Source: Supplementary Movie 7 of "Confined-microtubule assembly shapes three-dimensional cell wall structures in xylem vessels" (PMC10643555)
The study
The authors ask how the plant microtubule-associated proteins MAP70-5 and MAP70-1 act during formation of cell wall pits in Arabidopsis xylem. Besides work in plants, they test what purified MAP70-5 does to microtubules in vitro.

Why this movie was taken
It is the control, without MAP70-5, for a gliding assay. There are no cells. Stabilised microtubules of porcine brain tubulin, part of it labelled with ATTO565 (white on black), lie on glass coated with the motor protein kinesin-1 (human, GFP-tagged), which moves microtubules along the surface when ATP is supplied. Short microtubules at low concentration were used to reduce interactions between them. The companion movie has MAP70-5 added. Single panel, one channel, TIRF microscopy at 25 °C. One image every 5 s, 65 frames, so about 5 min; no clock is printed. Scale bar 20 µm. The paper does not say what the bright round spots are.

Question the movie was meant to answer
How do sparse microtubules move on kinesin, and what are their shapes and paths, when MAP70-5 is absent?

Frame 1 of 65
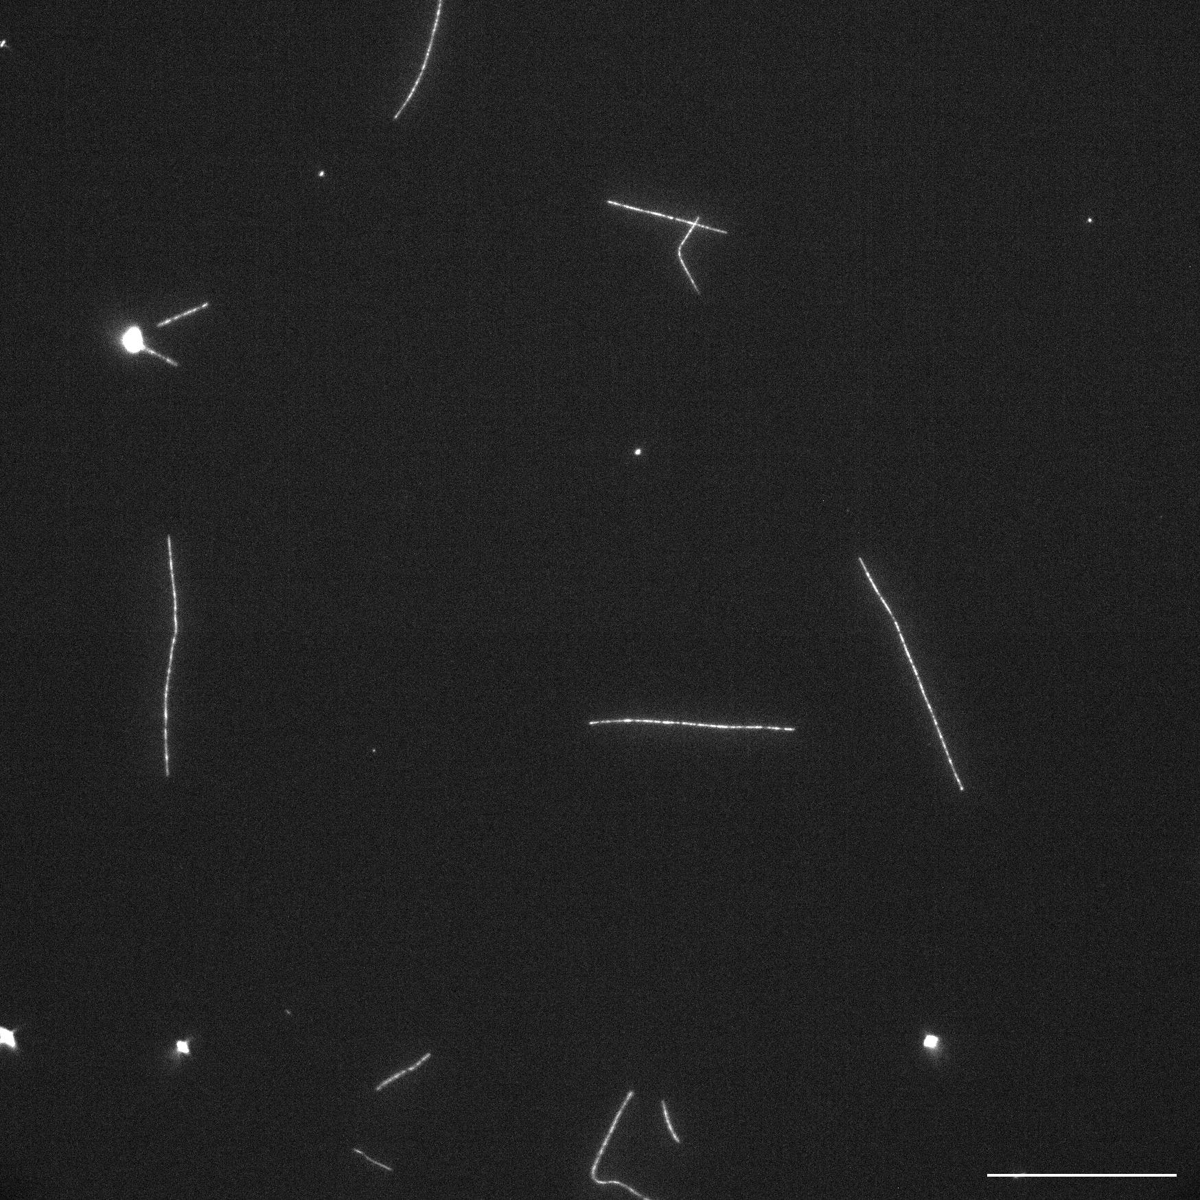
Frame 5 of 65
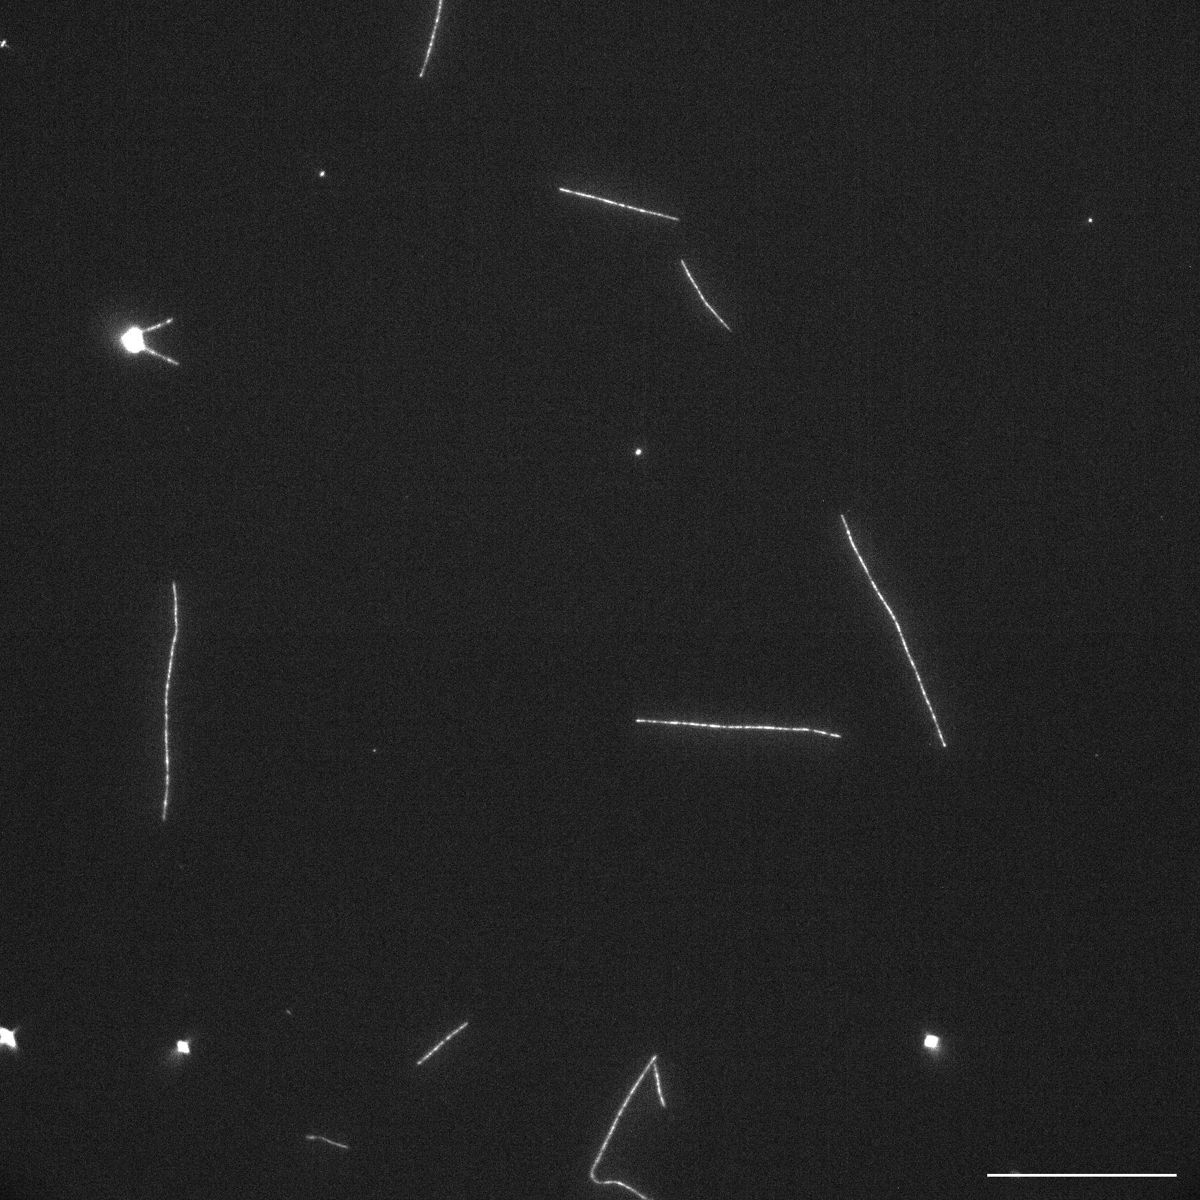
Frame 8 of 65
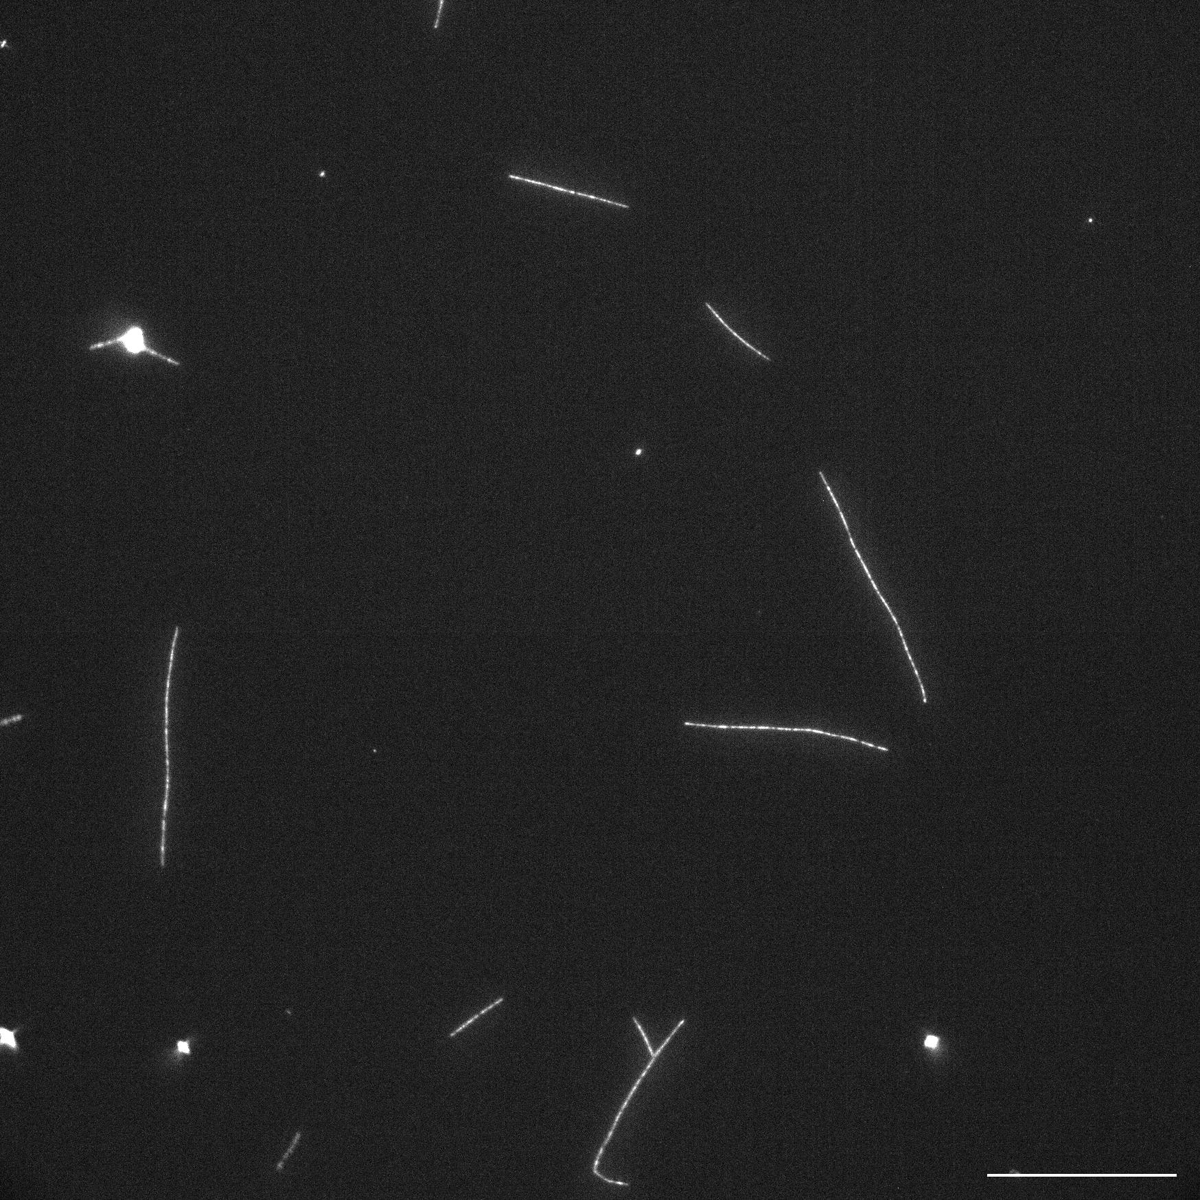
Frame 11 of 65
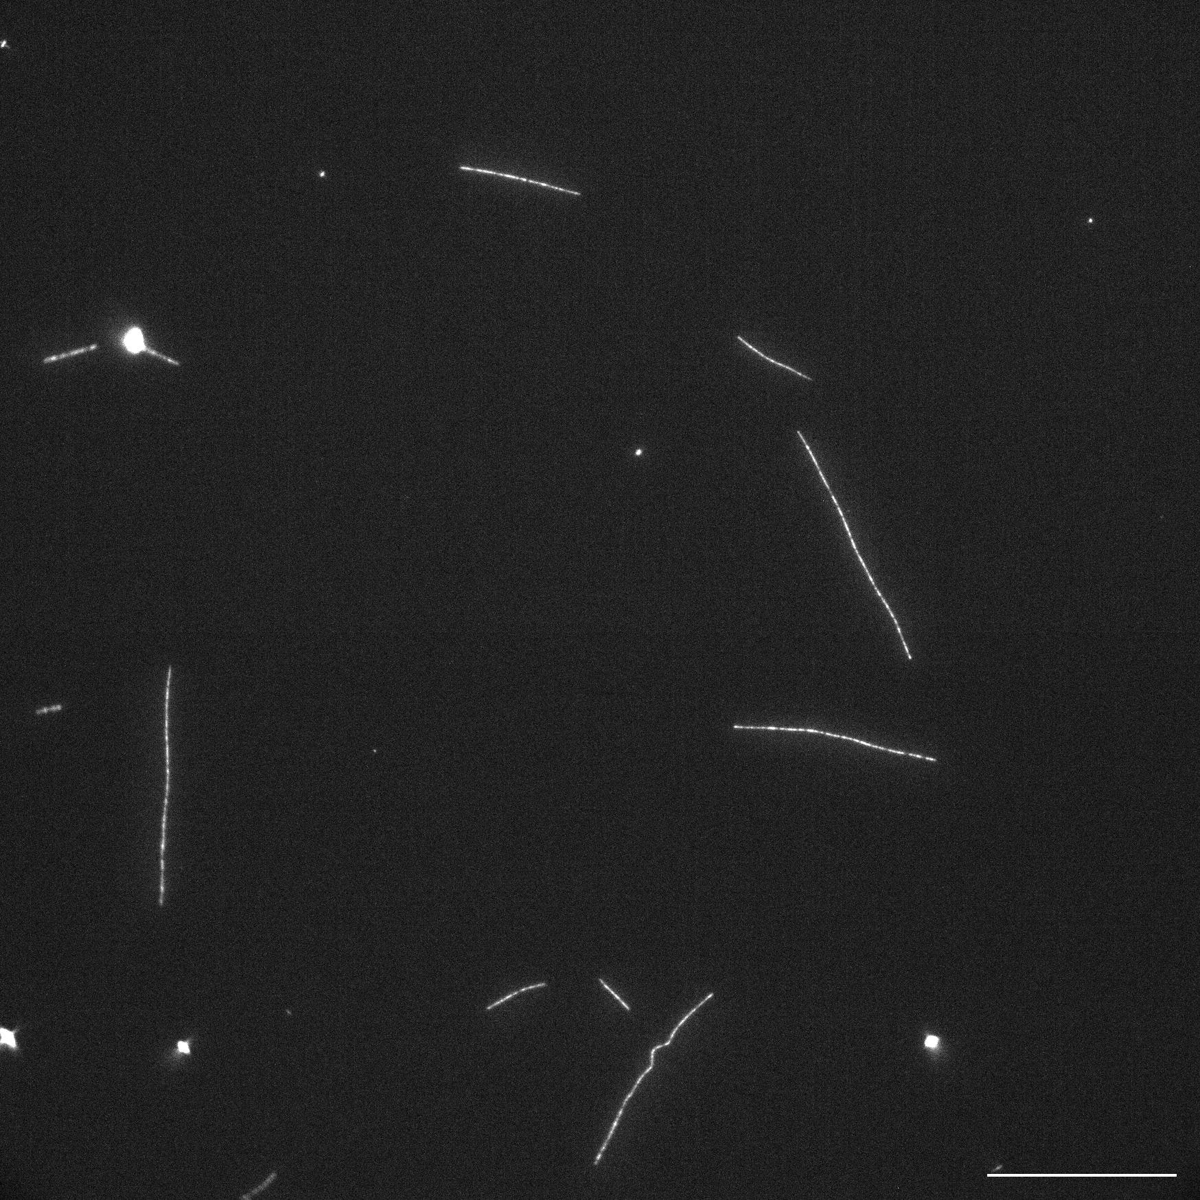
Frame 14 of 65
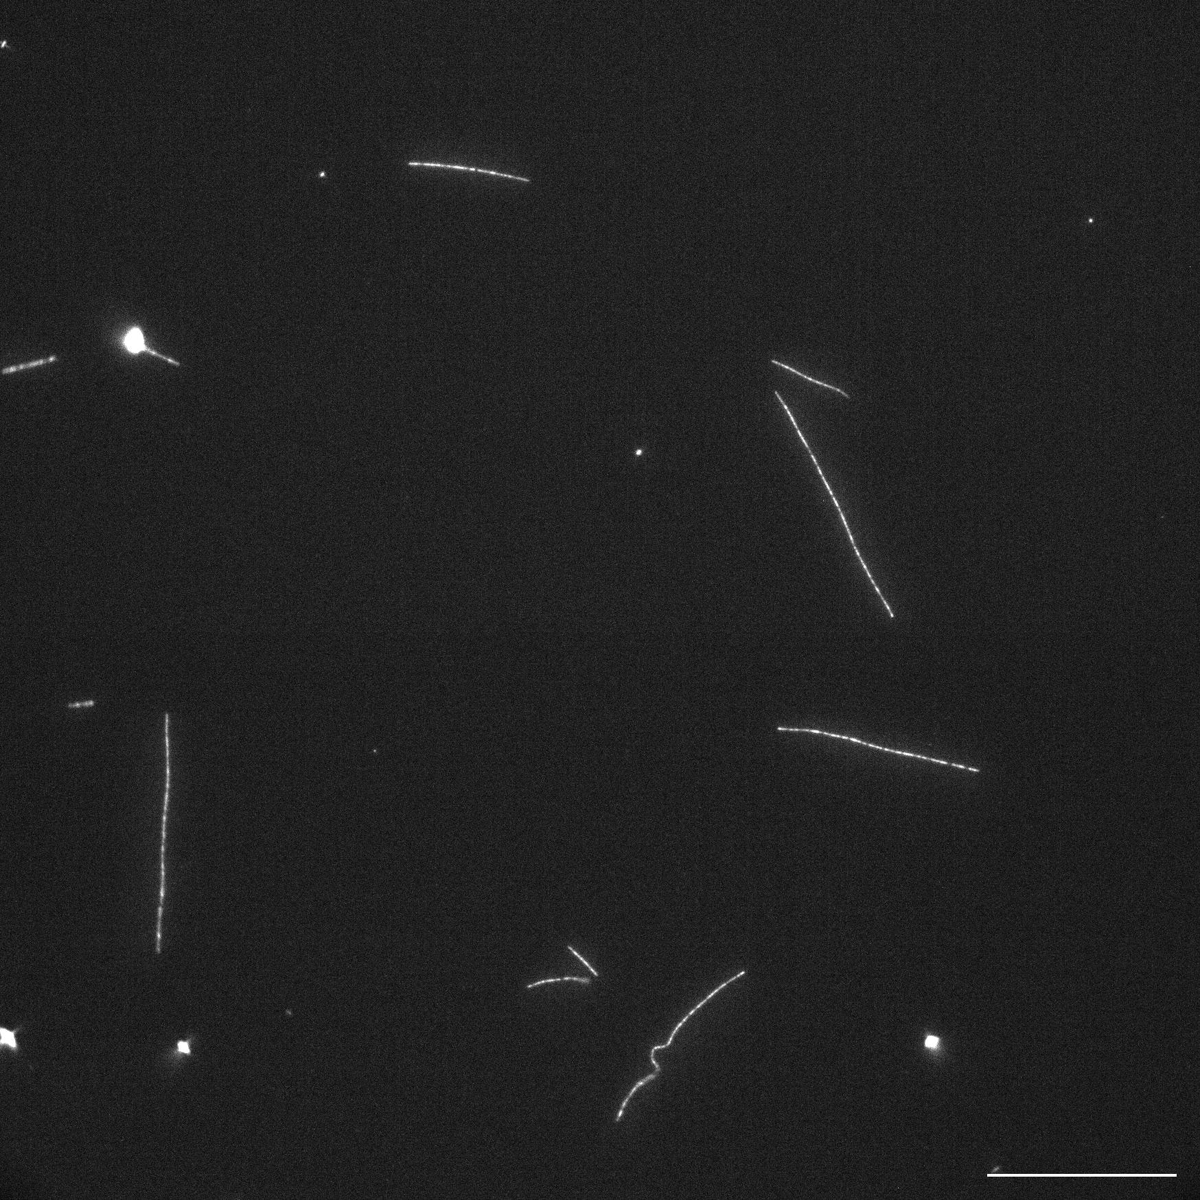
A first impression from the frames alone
Short microtubules turn far more than long ones, each mostly in one rotational sense. Seen, estimated by eye from the contact sheets: the initially kinked filament goes from heading down-right to up-left, a net turn of about 180-200° in one sense, with one brief reversal around frames 15-17. The crosser goes from up, through left and down, to down-right, about 190° in the same sense. The tip-swinging one turns about 140° the opposite way, and the faint one about 80° before leaving. The long filaments, over similar paths, change heading by about 15-25°, except the formerly buckled one at about 60°. The notes logged separate open-glass turns and said there was no persistent circling, but did not add the turns up or compare lengths. Established: if only the free tip between motors sets the path, wandering should depend little on total length. Inference: short filaments may pivot on few motors, or some may carry a fixed intrinsic bend that does not average out because the lattice does not rotate. Opposite senses argue against one assay-wide chirality. A few filaments could also do this by chance. It matters because a MAP70-5 comparison of path curvature would be biased if filament lengths differ.

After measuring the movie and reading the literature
Three short gliding microtubules mostly turn one way
In one control movie without MAP70-5, 3 of 14 kinesin-driven microtubules (3 of 8 short ones, 0 of 6 long ones) turned mostly in one sense through 134-249°, but the two shortest, about 2 µm, ran nearly straight, so being short is not enough to make a microtubule turn.

The two tests this finding most needs cannot be run: a second sparse control movie does not exist, and nothing in the images shows whether filaments roll or how their front ends are built. What follows is one field of 14 filaments.

Microtubules pushed by kinesin wander because the loose front tip is caught by the next motor at a slightly random angle. The first reader saw four short filaments turn much more than long ones, mostly in one sense. Traced, 3 of 14 do: 7.6, 3.8 and 5.5 µm filaments turn by +249°, +195° and -134° over 94, 67 and 52 µm. Successive bends share a sign more than chance allows at 4-µm steps (p<0.001, 0.002, 0.004). At 8-µm steps this weakens to 0.002, 0.03 and 0.065, and only the first clearly survives correction for 14 filaments. The fourth, faint filament leaves after 16 µm and is not significant.

The length rule is weaker. The list left out four short filaments; the two shortest, about 2 µm, turn only 9° and 19° over 46 and 35 µm, and two of 6-7 µm run nearly straight on short, partly obstructed paths. Net turning per µm differs between short and long (p=0.03), but absolute turning and persistence length do not follow length (p=0.7). With MAP70-5, 10 and 12.6 µm filaments also look one-sided and a 5.3 µm one does not.

Mechanism is narrowed, not found. Pivoting is unlikely, because turners follow their own tracks within 0.11-0.15 µm. They are as bright per length as long filaments, so not half-tubes; the faint one is about half as bright and may be a protofilament bundle, as described on GFP-kinesin (PMC5175155). A slight bend or uneven front end peculiar to each filament is my best guess, and slow rolling is known among some filaments under 12 µm (PMC4569553). Against a constant bend, the turning rate is uneven along each path. Chance with selection is about as likely.

The source paper shows these tracks in Fig. 6f and pools them into 105.65 µm; my pooled value is 103 µm. I found no breakdown by length or sense in the passages read. Length mix does not by itself create the MAP70-5 difference: above 9.9 µm it is 270 against 52 µm (6 and 6 filaments). At 3-9 µm no difference is seen (49 against 57 µm, 6 and 3).

Arcs by gliding microtubules are an old, debated phenomenon; what is added is small. The decisive test is many sparse control fields with length, brightness, signed curvature and rolling measured together.

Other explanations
1. Chance: ordinary tip wandering plus selection of the curliest (about 40%). For: 3 filaments, one field, weak after correction and at 8-µm steps, uneven turning. Against: sign-flip and worm-like-path p values, clearest for the kinked filament.
2. Pivoting on few motors (about 5%). Against: no sideways sweep, and the ~2 µm filaments, which should pivot most, have the longest path persistence lengths (758, 814 µm).
3. Half-width protofilament bundles (PMC5175155). Against for the three turners: normal brightness. For the faint fourth: 274 per px against about 430-620, and a wavy path (persistence length about 16 µm). About 50% for that one filament only; weaker labelling or greater height above the glass are alternatives.
4. Crossings or obstacles (about 10%). For: the tip-swinger turns while meeting the hooked filament, its tip loose at frames 10 and 18. Against: most turning of the kinked one (frames 26-65) and the crosser (17-35) is in open glass; a long filament whose tip also swings stays straight overall.
5. Flow, torque or one assay-wide chirality (<5%): opposite senses in one field.
6. Speed (<5%): most filaments slow with time; the ~2 µm pair is slower (about 90-215 nm/s, then near 0) and so is the one released from the spot (115-203), while the turners (about 220-330) match the long ones (260-360).

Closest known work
Nearest: PMC5175155 (opened by keyword). GFP-kinesin splits microtubules into bundles of 50 ± 14% brightness that glide in strong curves; it calls arcs by whole microtubules an older 'mysterious phenomenon' and proposes a short curved bundle at the front end. Same: arcs on kinesin by full-brightness filaments, and one half-bright wavy one. Differs: those bundles curl to sub-micron rings, here the radius is about 20 µm.
Left as new: only signed, per-filament turning in one small control field, with the observation that 2 of 2 filaments near 2 µm are straight.
- PMC8866476 (opened by keyword): simulated path persistence length 0.2-0.5 mm, measured 0.1-0.5 mm, without assuming length dependence. No one-sided filaments in the passages read.
- PMC4569553 (opened by keyword): microtubules roll on kinesin-1 with the lattice supertwist; pitches over 10 µm only in filaments under 12 µm. No path curvature in the passages read.
- PMC10505170 (opened by keyword): segmented-isotype microtubules glide on sinuous paths; not one-sided.
- PMC8287809 (opened by keyword): stiffness affects gliding patterns; no length-dependent turning in the passages read.

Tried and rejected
- Simple length rule: the two ~2 µm filaments are nearly straight; absolute turning and persistence length do not follow length.
- Constant turning rate: not seen; rates vary widely along each path.
- Pivoting: no sideways sweep. The 0.83 µm deviation for the filament held at the spot probably reflects an imperfect trace.
- Half-width bundles as cause of the three turners: normal brightness (a first attempt, a check, returned nothing).
- Body shape inflating or hiding turning: removing the first body length keeps the contrast.
- Length mix as the source of the MAP70-5 difference: above 9.9 µm persistence length is 270 µm control against 52 µm with MAP70-5 (6 and 6; bootstrap 142-730 and 33-111). At 3-9 µm no difference is seen, 49 against 57 µm (6 and 3). So length mix alone does not create it in these two movies.
- Not run: sign-flip test on Movie 8. Cannot be run: rolling, protofilament number, motor density, a second sparse control.
- Searches gave no direct match in the open collection; older gliding literature is largely outside it.

